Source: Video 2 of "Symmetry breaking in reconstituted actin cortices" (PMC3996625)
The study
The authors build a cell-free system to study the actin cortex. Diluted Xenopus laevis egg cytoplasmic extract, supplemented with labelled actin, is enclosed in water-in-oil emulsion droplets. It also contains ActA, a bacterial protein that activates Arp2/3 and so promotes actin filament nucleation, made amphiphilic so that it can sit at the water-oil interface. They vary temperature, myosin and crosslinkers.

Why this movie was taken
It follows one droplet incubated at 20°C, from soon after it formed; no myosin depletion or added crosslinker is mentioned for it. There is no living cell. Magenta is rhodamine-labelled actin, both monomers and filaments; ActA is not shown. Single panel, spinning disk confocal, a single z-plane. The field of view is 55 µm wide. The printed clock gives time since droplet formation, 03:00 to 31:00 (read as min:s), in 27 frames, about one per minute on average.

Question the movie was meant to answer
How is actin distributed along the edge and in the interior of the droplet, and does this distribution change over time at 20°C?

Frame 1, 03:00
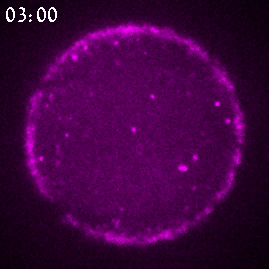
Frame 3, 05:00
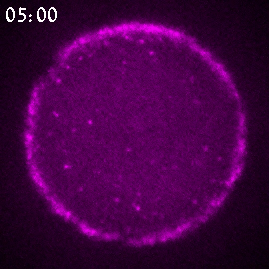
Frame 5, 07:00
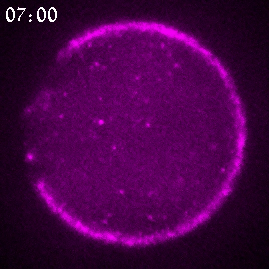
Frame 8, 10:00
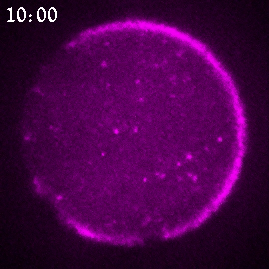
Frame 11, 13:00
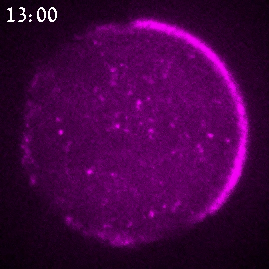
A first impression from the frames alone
The cap forms over a stretch of cortex that was almost broken, not over the early bright arc. Seen: at 05:00-06:00 the rim has two weak stretches, nearly opposite each other. The thin shoulder opens into the lasting gap. The other, almost interrupted at 06:00 in the close-up, fills by 07:00-08:00 and lies within roughly 10-15° (by eye) of the later cap's middle. The early bright arc sits about a quarter turn or less from that place at 05:00-06:00. The brightest zone then appears to travel along the rim toward the future cap middle by 10:00-12:00, while the nearby gap edge hardly moves until about 09:00. Inference: early local density does not choose the pole. Once one weak site opens, network may converge and repair the other. Local assembly in the thin stretch would look similar. The notes mention the early bright arc and the filling of thin stretches, but not this reversal.

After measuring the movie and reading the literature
Actin cap centres on a briefly thin spot
In one artificial cell, the actin shell gathered into a cap centred on a spot that had briefly been among its thinnest, as shell material moved towards that spot from both sides and the early bright patch was only carried along.

The actin shell in this droplet contracts into a cap on its right side. The first reader noticed that the cap's middle had earlier been almost broken while the brightest arc lay elsewhere. In this one droplet that is right. The cap midpoint stays at 21-25° from 09:00 to 27:00. A dip at 16-17° at 05:00 and 06:00, about half the density of its flanks, then refills. The brightest arc sits 55-60° away and is carried inward.

Several details count against the stronger version. Three dips, not two, are equally deep at 05:00, and the one that opens into the gap is 129° from the thin site. The site was unremarkable at 03:00 and 04:00. One of three dips falling this near the pole has a chance of about one in ten. So early brightness did not mark the pole here, but a preference for thin sites is not shown.

Movement explains more than density. In 10 of 10 intervals up to 13:00, texture on the lower flank moves up and texture on the upper flank moves back, both towards the site. In 05:00-07:00 both flanks exceed a null made from mismatched frames. Speeds reach 2-2.8 µm per minute, within the authors' range.

Whether this convergence precedes the gap is not settled. At 03:00-05:00 there is real motion and the lower flank is clear, but the upper flank is below its null. Convergence at 24° fits no better than divergence from 288°. From 07:00 to 11:00, free fits also prefer other centres, mainly the still gap sector. The reader's order, gap first and convergence second, therefore stays possible.

Along assumed flow lines the thin material thickens about threefold in three minutes, more than compression should give. This suggests local assembly; the authors' 73-second recovery permits it, but it was not tested. The bright arc hardly changes, yet it is partly clipped.

The paper reports the flow and plots this movie's kymograph without relating early density to the pole. The nearest known result opened is that extract droplets contract at a density-independent rate, with speed linear in distance. A cortical cap whose middle was briefly a minimum is a new case of that kind, not a new rule. None of the three other movies follows a cap from the start. Comparing early dips, arcs and flow with the pole in the authors' 32 droplets would decide it.

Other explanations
1. First reader's order: the gap opens, then the network converges and refills the other weak site (about 25%). For: both flanks move inward above the null only from 05:00, when the gap opens. Against: the lower flank already moves towards the pole at 03:00-05:00. Dips at 224° and 151° at 03:00 could be an earlier trigger. Timing does not separate cause and effect here.
2. Local assembly alone, no flow (under 5%). Against: opposite shifts of the two flanks in 10 of 10 intervals. Assembly as a contributor is likely, not tested.
3. Whole-shell rotation (under 5%). Against: 4° or less per frame and opposite flank motion. Sliding out of the plane cannot be excluded.
4. The dip sits at the pole by coincidence (about 50%; compatible with the best explanation). For: three equal dips, chance about 0.1, absent before 05:00.
5. Clipping hid a pole maximum (under 2%): no clipped pole pixels at 05:00 or 07:00.

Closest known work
PMC7173961 (opened by keyword passages; nearest): Xenopus extract droplets contract at a homogeneous, density-independent rate, speed linear in distance from the contraction centre, turnover about 1 min (citing Malik-Garbi 2019, not opened). Same kind of flow, and a reason density need not set the centre. Differs: bulk network, not a cortical shell; no early thin spot in the passages read.
PMC3996625 (opened; source): same movie, flow and kymograph; no comparison of early density with the pole.
PMC7349012 (keyword passages): minimal actomyosin cortices in droplets; suggests the asymmetry of the largest cluster sets direction, a rule pointing the other way.
PMC10043271 (keyword passages): liposome rupture with actin retracting from a pore; no second weak site refilled.
Carvalho 2013 papers: not found, not read.
Left as new: one cap middle that was a transient density minimum 55-60° from the early maximum.

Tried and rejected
Convergence on 24° before the gap as an established fact: withdrawn after the unrestricted null, split-rim and window tests. Single pre-gap fits (r 0.46-0.47, null 95% 0.58). Whole-shell rotation. Clipping as the cause of the dip. Two opposite weak sites. A deficit at the pole from the start. Video 4 as a repeat. The end of a check crashed and was redone in a check.

